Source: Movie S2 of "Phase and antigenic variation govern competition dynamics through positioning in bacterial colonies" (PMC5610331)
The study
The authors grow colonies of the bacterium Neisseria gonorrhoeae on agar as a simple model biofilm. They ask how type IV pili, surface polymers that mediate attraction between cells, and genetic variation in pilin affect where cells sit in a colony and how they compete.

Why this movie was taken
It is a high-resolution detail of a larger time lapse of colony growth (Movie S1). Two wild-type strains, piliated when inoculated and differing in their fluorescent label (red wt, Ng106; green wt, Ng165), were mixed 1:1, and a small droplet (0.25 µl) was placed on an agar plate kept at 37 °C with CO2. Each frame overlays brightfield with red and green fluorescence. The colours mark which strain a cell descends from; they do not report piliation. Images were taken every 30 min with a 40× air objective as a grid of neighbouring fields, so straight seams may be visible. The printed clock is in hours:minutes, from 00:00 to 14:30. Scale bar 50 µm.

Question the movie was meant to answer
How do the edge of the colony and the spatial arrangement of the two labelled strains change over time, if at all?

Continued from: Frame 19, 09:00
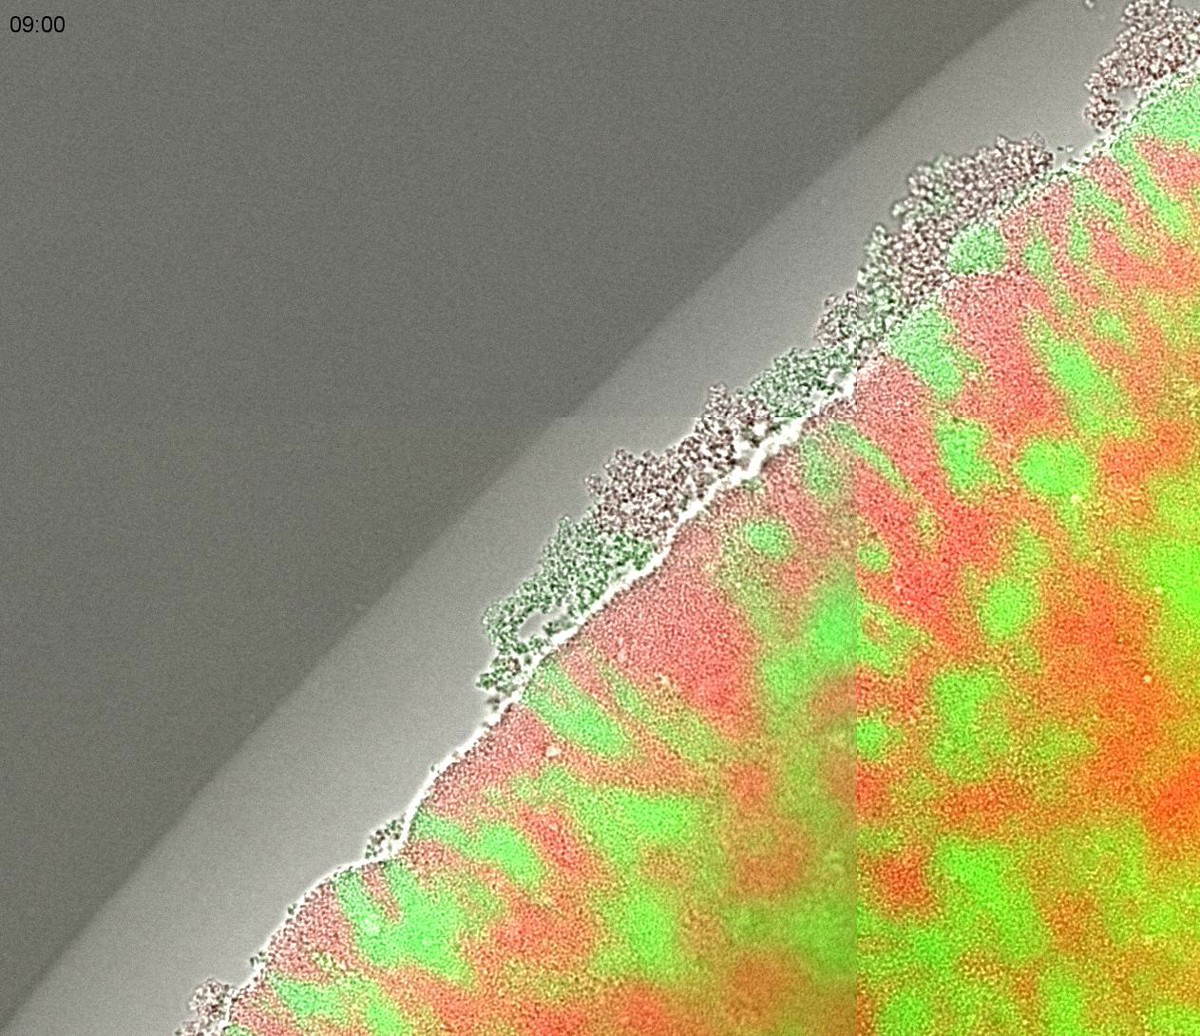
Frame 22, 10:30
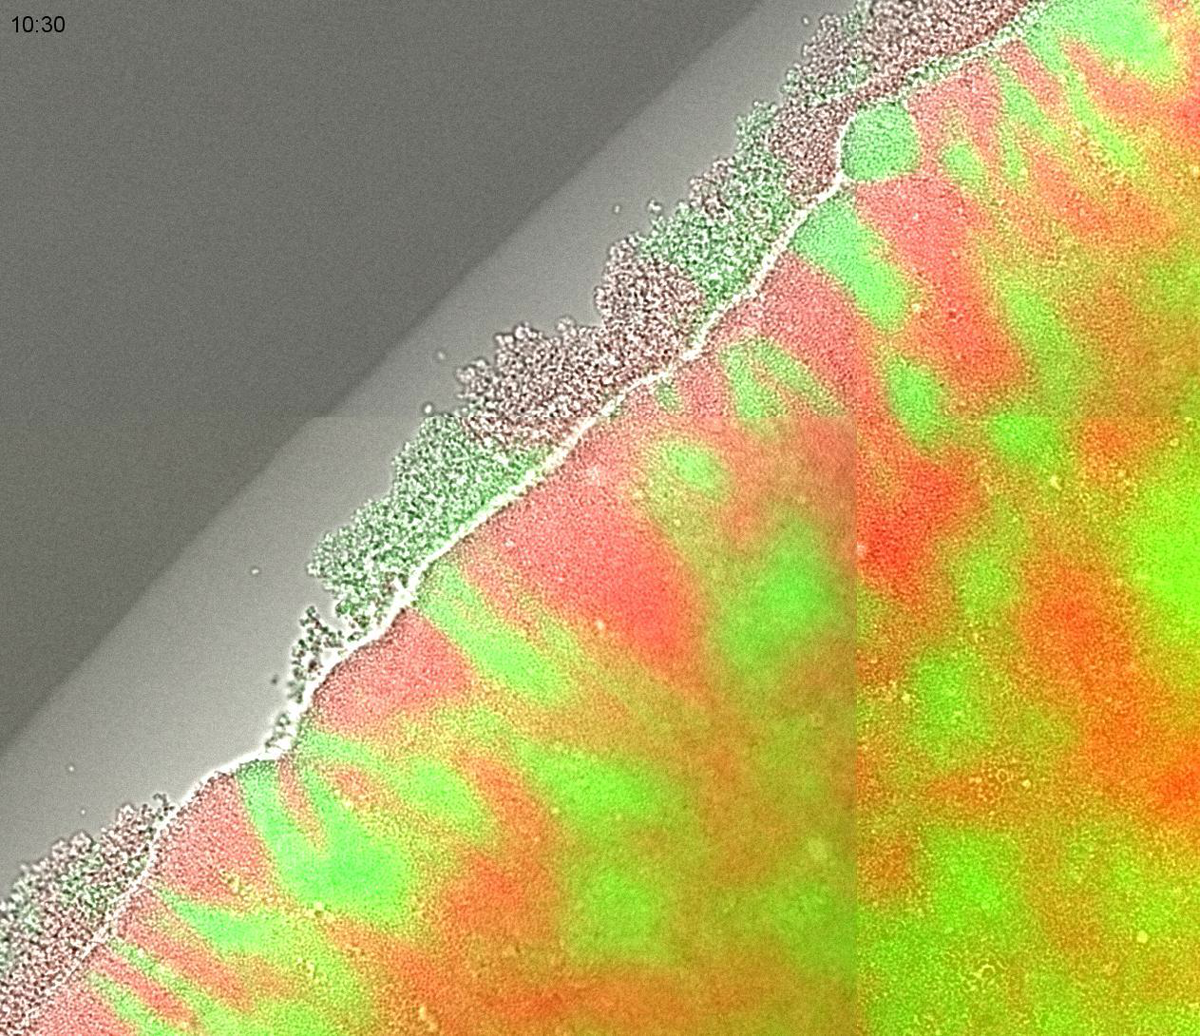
The colony is still expanding as two populations, and the loose fringe now looks self-sustaining. The dense body advanced about 40 µm, some twenty-five cell widths, yet the fringe ahead of it widened modestly, closed a hole within the Ng165 lobe and became a continuous belt along much of the margin. That lobe lies in front of both an Ng165 sector and a broader Ng106 one, so cells could still reach it from directly behind, but its spread across Ng106 suggests that its own division maintains much of it. I see little further sideways slip. Between fringes, sparse tufts shed single cells into the meniscus, consistent with weak cohesion, but pilin changes remain unproven.

Inside, a patch just behind the front moved outward about two-thirds as far as the front, and deeper ones only about a sixth to a third. This gradient lengthens the radial sectors and suggests that division near the rim drives most spreading. The rounded Ng165 domain at the boundary instead roughly doubled in area without stretching and still bulges outward, perhaps a clone with altered cell attraction. Neither lineage has lost the edge.

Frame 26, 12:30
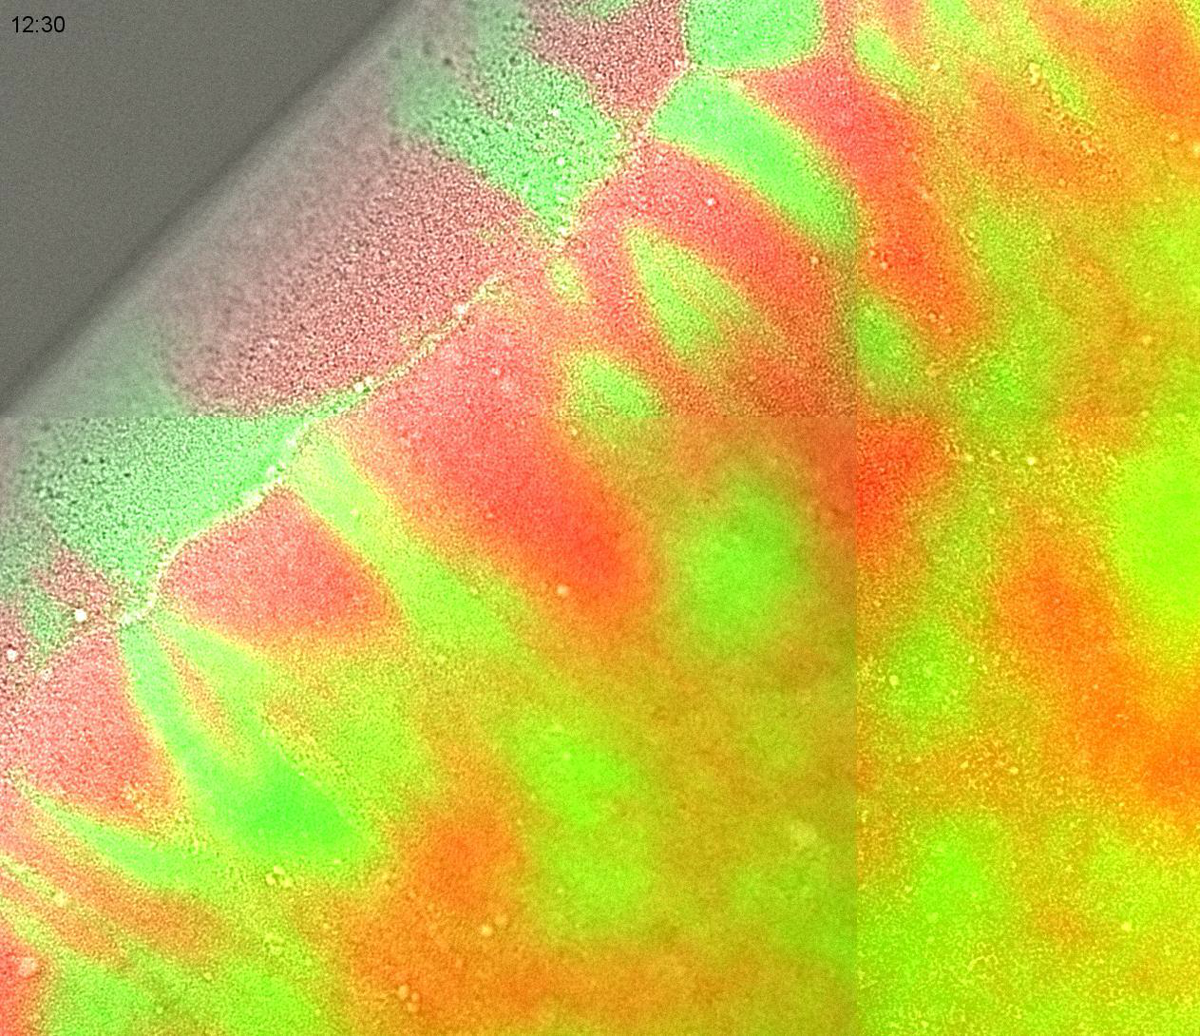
The loose fringe has become the faster-moving leading population, spreading ahead of a dense body that also keeps advancing. The dense boundary moved about 50 µm, some thirty cell widths, at a steady 25 µm per hour. Between 10:30 and 12:00 the outer cells advanced at about 40 µm per hour, so the fringe nearly doubled in depth; it closed the last sparse gap by 11:30 and nearly filled the meniscus by 12:00. Its label signal strengthened and the bright boundary line became thin and beaded, suggesting that the fringe is thickening and the optical step between populations is shrinking; outermost blur also reflects focus.

The fringe's Ng106 and Ng165 blocks enlarged without intermingling widely, but not equally. One Ng106 block pushed a flank some 35 µm along the edge, ahead of part of the neighbouring Ng165 lobe, before this shift stopped near 12:00. So even less cohesive cells probably spread mainly by local division and pushing, and tight pilus bonding is not needed to keep relatives together. Weaker pilus attraction would explain their leading position, but piliation remains unmeasured.

Behind, sectors lengthened as the front outran deeper patches. An Ng106 sector was capped by the Ng165 fringe by 11:30. The rounded Ng165 domain expanded and stayed compact until it began to leave view. Both lineages persist at the edge.

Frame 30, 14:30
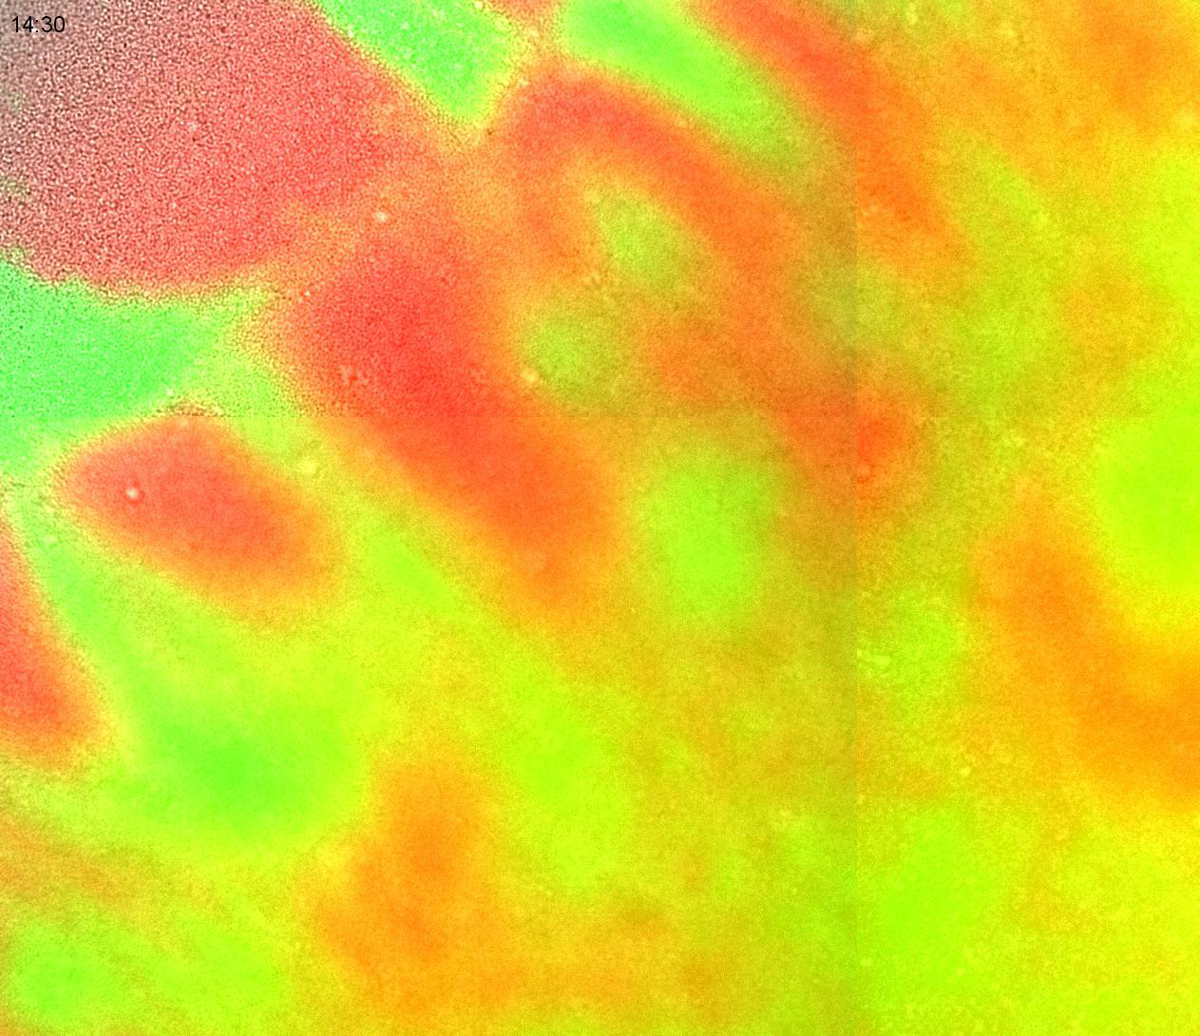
The loose outer population now dominates the expansion while the dense body follows more slowly. The outer limit crossed the remaining agar at nearly 50 µm per hour and had essentially left view by 14:00, advancing more than twice as fast as the old dense boundary, which slowed to just under 20 µm per hour. The fringe's Ng106 block extended outward as a broad front while its flanks held almost still, some 90–95 µm apart, and its label strengthened. With no broad invasion by Ng165 next to it, this is consistent with outward growth and thickening in place.

The bright line between the populations faded by 14:00, so their thicknesses probably now match. A lineage boundary persists where an Ng165 block caps an Ng106 sector; that sector has rounded and remains shut off from the front by other cells rather than by losing viability, as far as its label shows. Overlapping labels there could mean layering, limited mixing or blur.

Deeper patches moved only about a fifth to a half as far as the boundary, keeping growth concentrated outward. Two Ng165 islands inside Ng106 dimmed, perhaps overgrown or out of focus. The edge thus passed from a fine mixture to a few broad clonal blocks of both strains. Reduced pilus attraction in the fringe remains likely but unmeasured.

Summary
Gonococci in this colony combine division with cell-to-cell attraction, which other work attributes largely to type IV pilus binding and retraction (PMC4565587). From 00:00 to 03:30, scattered cells and small clusters condensed into microcolonies that fused and rounded like viscous droplets, while the edge barely moved. By 05:30 growth had knitted these into a sheet, and by 07:30 into a continuous colony. Division outpaced rearrangement, so finely mixed Ng106 and Ng165 cells gave way to clonal patches. Outward growth, fastest near the rim, then stretched patches at the front into radial sectors, hinted at by 07:30 and clear from 09:00 to 12:30.

The margin split in two, with loose outer cells by 05:30 and distinct lobes by 06:00 ahead of a dense, smooth-edged body. The fringe grew as separate lineage blocks and became a belt along much of the margin by 10:30. It then pulled ahead, at about 40 against 25 µm per hour until 12:00 and nearly 50 against under 20 later, leaving view by about 14:00. Weaker pilus attraction probably explains the fringe, since gonococci with fewer pili or weaker pilus bonds sort to colony fronts (PMC4625442), but piliation was not measured.

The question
The movie answers the descriptive question clearly for this stretch of edge, until the front leaves view. The edge changed from a thin rim of scattered cells (00:00) to dense clumps (03:00), then to a smooth body preceded by loose lobes (07:30) that became a broad fringe (10:30). Over the same frames the strains went from finely mixed, to patches, to radial sectors and broad single-lineage blocks, still visible at 14:30. Neither strain won the edge. The wider view of this colony (Movie S1) shows broad outer blocks of both strains all around it to 24:00, so this stretch is not unusual for the colony. The movie answers only partly why this happened: the labels show ancestry, not pili, so pilin variation remains an inference, and one colony cannot show how typical these patterns are.

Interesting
1. A rounded Ng165 domain at the dense boundary bulged from about 07:00, and by 10:30 had enlarged several-fold while staying compact as neighbouring patches stretched. It may be a clone with altered attraction or surface tension, but compact rounded domains of both strains later dot the old boundary in Movie S1, so rounding may be a general property of the cohesive body. I am fairly sure of the behaviour, but not of the cause. Isolate the domain, sequence *pilE* and pilus phase-variable genes, and measure cell attraction.

2. A smooth wet-looking band outside the cells widened from a few micrometres at 03:00 to over 40 µm by 09:00, before the fringe filled it. The colony may draw water from the agar, perhaps osmotically through secreted material, as in *Vibrio cholerae* (PMC5569112), giving fringe cells fluid to spread in. I am fairly sure it widened, less sure it is liquid. Measure its height profile, track beads in it, and vary agar stiffness and osmolarity.

3. An Ng106 sector was capped by Ng165 and cut off from the front by 11:30, and stayed so to 14:30; meanwhile an Ng106 block in the fringe pushed sideways ahead of Ng165 (10:30–12:00). Faster outer cells may close sideways over slower sectors, so edge position rather than division rate decides succession. Confidence is low, since layering could look similar. Use confocal stacks, and mix non-piliated and piliated strains with swapped labels.

